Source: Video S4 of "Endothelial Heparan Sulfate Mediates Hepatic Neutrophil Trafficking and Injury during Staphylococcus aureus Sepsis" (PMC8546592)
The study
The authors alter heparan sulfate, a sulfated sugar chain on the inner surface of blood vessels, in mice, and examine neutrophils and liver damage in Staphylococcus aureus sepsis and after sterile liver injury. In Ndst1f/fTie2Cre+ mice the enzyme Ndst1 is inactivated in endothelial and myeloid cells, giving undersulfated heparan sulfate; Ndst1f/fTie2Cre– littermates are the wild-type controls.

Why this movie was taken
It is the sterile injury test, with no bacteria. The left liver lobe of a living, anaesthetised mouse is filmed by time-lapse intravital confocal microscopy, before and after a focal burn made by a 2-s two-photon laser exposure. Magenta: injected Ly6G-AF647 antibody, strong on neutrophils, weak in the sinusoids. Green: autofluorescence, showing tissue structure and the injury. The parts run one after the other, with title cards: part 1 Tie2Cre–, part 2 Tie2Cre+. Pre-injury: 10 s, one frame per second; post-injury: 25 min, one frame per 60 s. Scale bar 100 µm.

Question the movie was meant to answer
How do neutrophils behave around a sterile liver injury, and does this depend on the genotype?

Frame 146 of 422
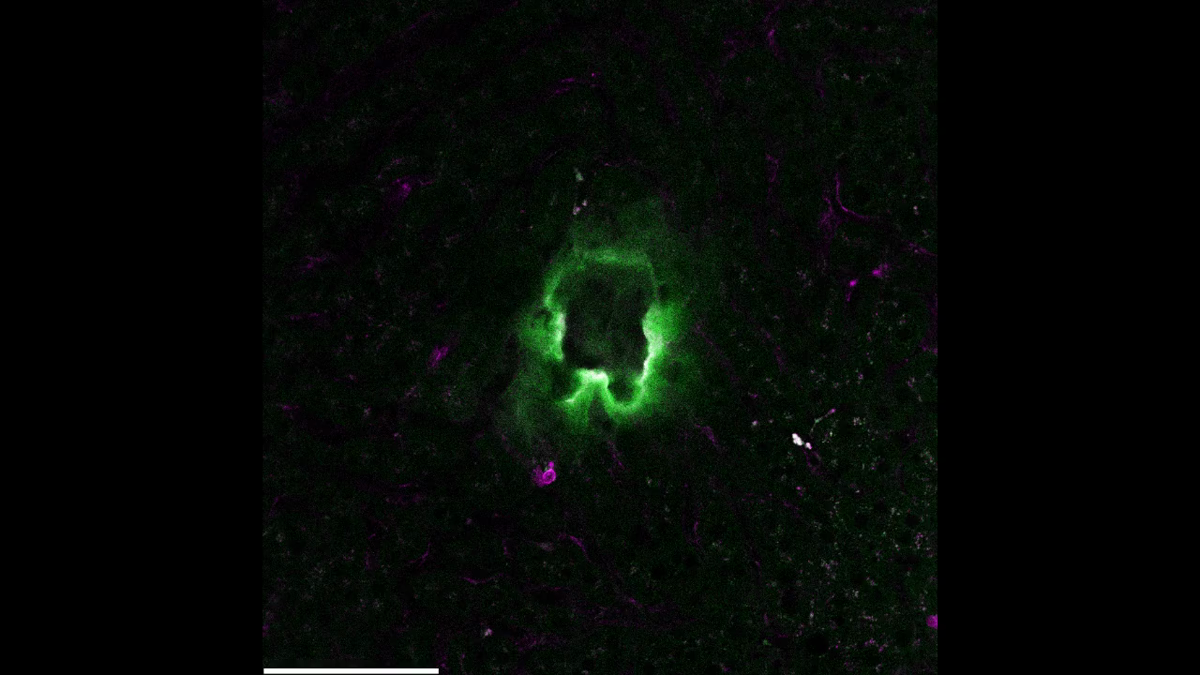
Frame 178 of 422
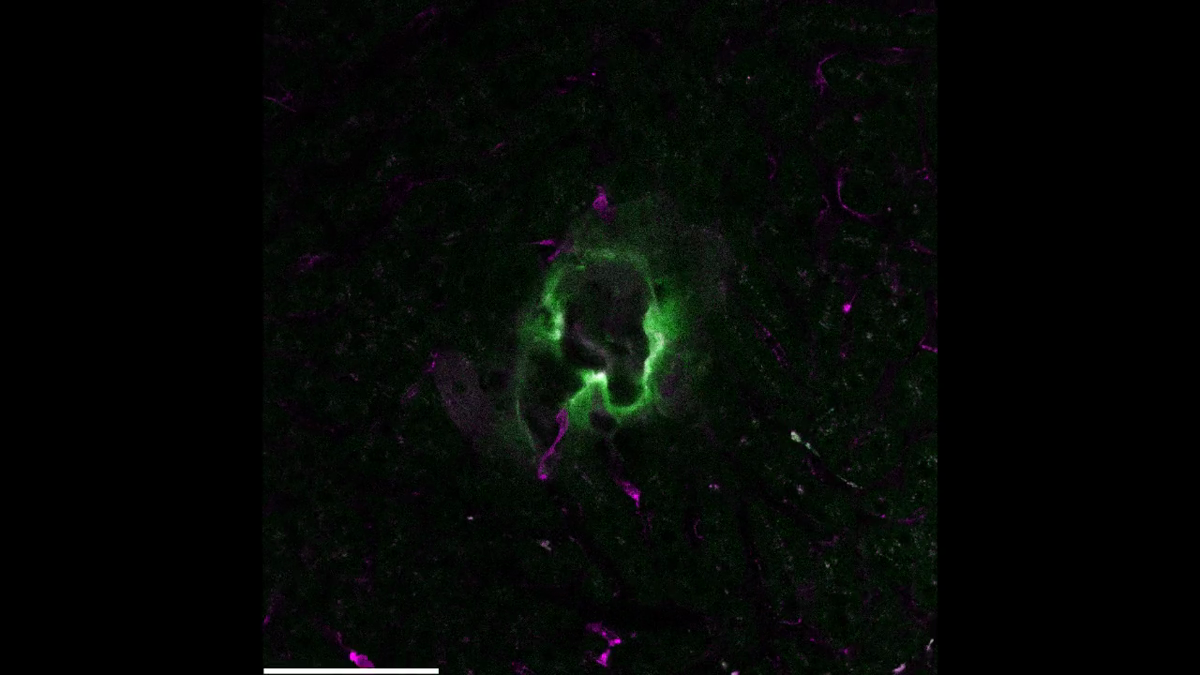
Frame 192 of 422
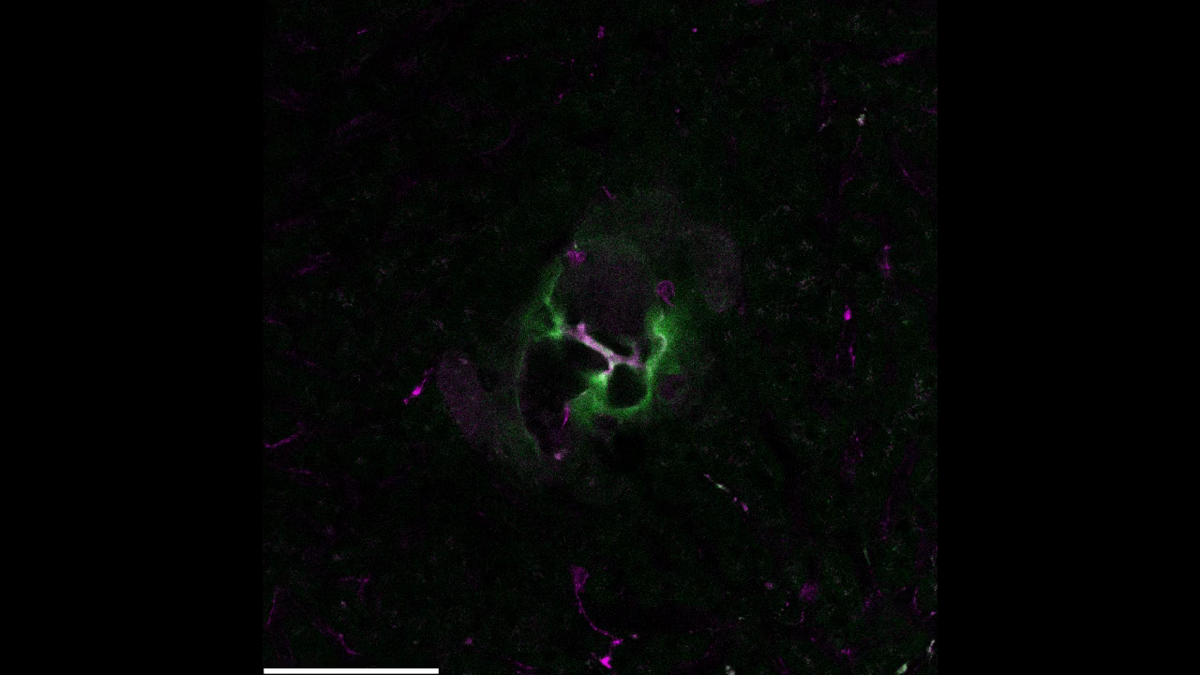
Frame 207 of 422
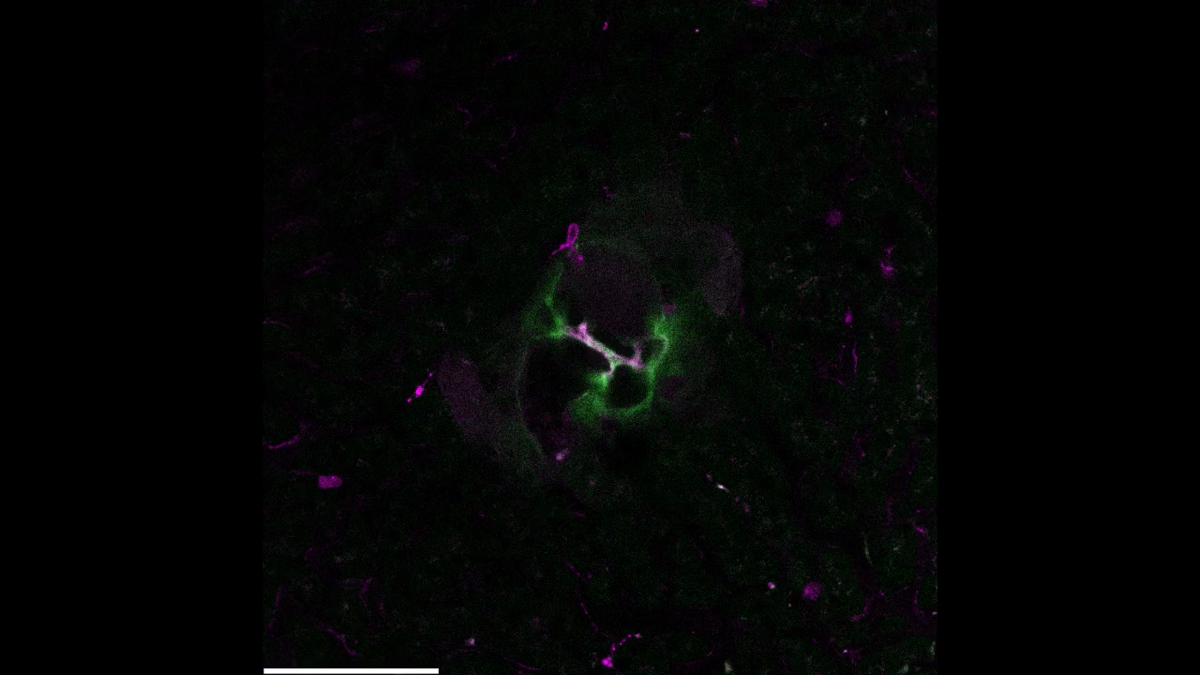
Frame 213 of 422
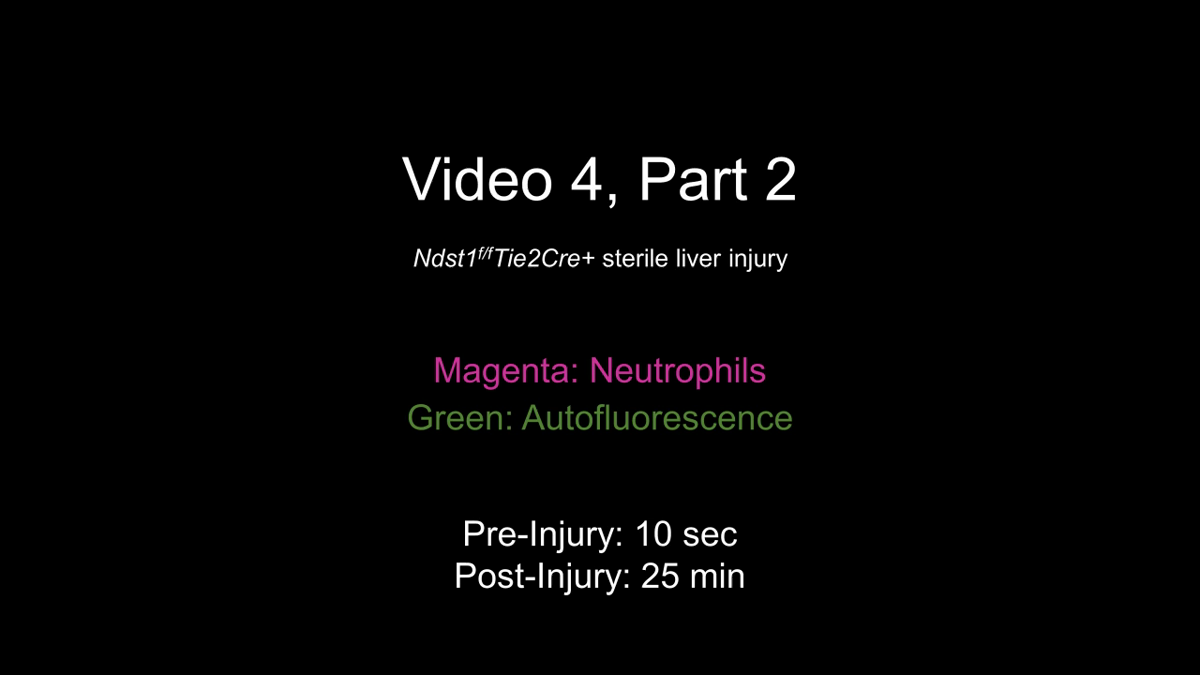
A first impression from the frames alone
Sharply bounded groups of hepatocytes fill with diffuse Ly6G-channel signal minutes after the burn. Frames: a faint patch on one flank at 154 is clear by 166 and persists to 207. A second bounded patch on another flank becomes distinct later, by about 190. Whole cells fill with straight edges and dark nuclei, while neighbours at a similar distance stay dark. Inference: delayed, all-or-none loss of membrane integrity lets antibody in, cell by cell or plate by plate, rather than a smooth heat gradient. This would mean the injury keeps growing after the laser stops, while neutrophils arrive. A rise in autofluorescence or a focal change could contribute.

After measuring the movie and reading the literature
Liver cells beside a burn slowly fill with dye
In one normal mouse, a small group of liver cells just outside a laser burn filled with the injected neutrophil-antibody colour over about ten minutes, and a second group did so later and less certainly, which may mean these cells became leaky after the laser had stopped.

What is untested comes first: there was no death dye, isotype antibody, neutrophil depletion or separate z-plane, and there is one burn in one mouse per genotype (a check and the movie). Cause and mechanism are therefore inference.

What is seen is that hepatocytes beside a laser burn need not be simply cooked or spared. In the wild-type liver two small groups just outside the ring take on the injected anti-Ly6G colour during filming. One of the two is firm. On the left, magenta triples over 12 minutes (10 to 30) while green rises by a quarter, with the focal plane nearly constant. It is the largest coherent rise in the field apart from moving neutrophils. The right group is weaker evidence: in pooled matched frames only 3 of 10 tiles rise clearly, all on the burn-facing side, and its main jump coincides with a plane shift. A deeper pair of images and Fig 5A support it. Across the ring 20 of 172 tiles rise, 9 of them in these groups and several others neutrophils.

The first reader's picture needs correcting. Filling takes about ten minutes and plateaus differ, so it is bounded in space but not all-or-none. The left cells were already brighter in the first post-burn frame. Raised starting green goes with filling, 12 of 43 tiles against 3 of 108, but does not decide it. The laser may have injured these cells at once, with leakage later.

The best explanation is gradual membrane failure that admits circulating antibody. A dark nucleus and retention above surrounding tissue fit. Against it, a neutrophil lies beside the left group in minutes 0-4, just as filling begins. None is seen beside the right group in any of 26 images, so neutrophil attack is unlikely to explain both, but it stays open for the left. A far-red product of heating is also open.

The mutant liver shows no left-strength patch, and a planted one was found 40 of 40 times, but a right-strength patch could be missed. No genotype claim follows. The infection movies are uninformative.

The paper displays both groups in Fig 5A without comment. The nearest opened paper shows plasma proteins, including antibody, collecting on necrotic liver over hours to days, and dye entry within minutes of a burn is already cited. What remains is a minute-scale example, and a warning that diffuse Ly6G signal beside an injury is not neutrophils.

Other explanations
1. Neutrophil-inflicted damage, about 15% for the left patch. FOR: bright magenta, neutrophil-like pixels lie within 25 px (about 14 um) of the left patch box in minutes 0-4 (64-226 px) and drop to 26 or fewer afterwards, so contact coincides with onset. AGAINST: signal is first clear in the lower/central part, not at the neutrophil corner, and the right patch has 0 such pixels in all 26 images. Out-of-plane neutrophils not excluded.
2. Far-red photoproduct in heated cells without antibody, about 13%. FOR: filled cells start with raised green; most tiles of comparable green do not fill, so green alone does not decide. AGAINST: green does not rise with magenta; 0 of 5 ring tiles brightest in green rise.
3. Focus shift alone, about 5%. Rejected for the left patch; only partly for the right (3 of 10 tiles in matched plane).
4. Endocytosis or filling of the space of Disse, about 5%. AGAINST: whole-cell fill rather than rims or puncta.
5. Display or compression artefact: negligible; R and B correlate 0.99 and neighbours do not change.

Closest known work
Nearest opened: PMC11696981 (passages). Thermal and paracetamol liver injury in mice; complement deposits on necrotic lesions, IgM on paracetamol lesions, and thermal stress is said to rupture plasma membranes. Same: plasma antibody collects in necrotic liver. Differs: endogenous proteins, hours to days, no minute-by-minute entry.
PMC8298444 (opened, passages): cites earlier work that a focal liver burn gives propidium-iodide-positive cells within minutes; shows SYTOX filling 1-2 h after electroporation. Same: in vivo permeability time course. Differs: nuclear dye, and electroporation.
PMC6115735 (opened, passages): SYTOX-positive hepatocytes with anti-Ly6G and an isotype control after paracetamol. Differs in insult and time scale.
PMC9634408, PMC8293431 (not opened, openings seen): burns deepen over time in skin.
Left as new: only the timing and cell-group pattern with an injected antibody in one liver.

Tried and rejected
Focus as sole cause: rejected for the left patch, only partly for the right. Equal rise in green: rejected. Switch-like filling: rejected. Green at start as a sufficient predictor: rejected. Patches already full in other planes: not testable. Genotype effect: in Tie2Cre+ an added +13 spot was detected 40 of 40 times in each of two plane-matched windows, so a left-strength rise within those windows would probably have been seen; a +7 spot was found only 27 of 40 and 19 of 40 times, so a right-strength patch could be missed, and the plane jump between windows is uncovered. Infection movies as controls: too dark. First Tie2Cre+ difference map discarded because of plane shift.

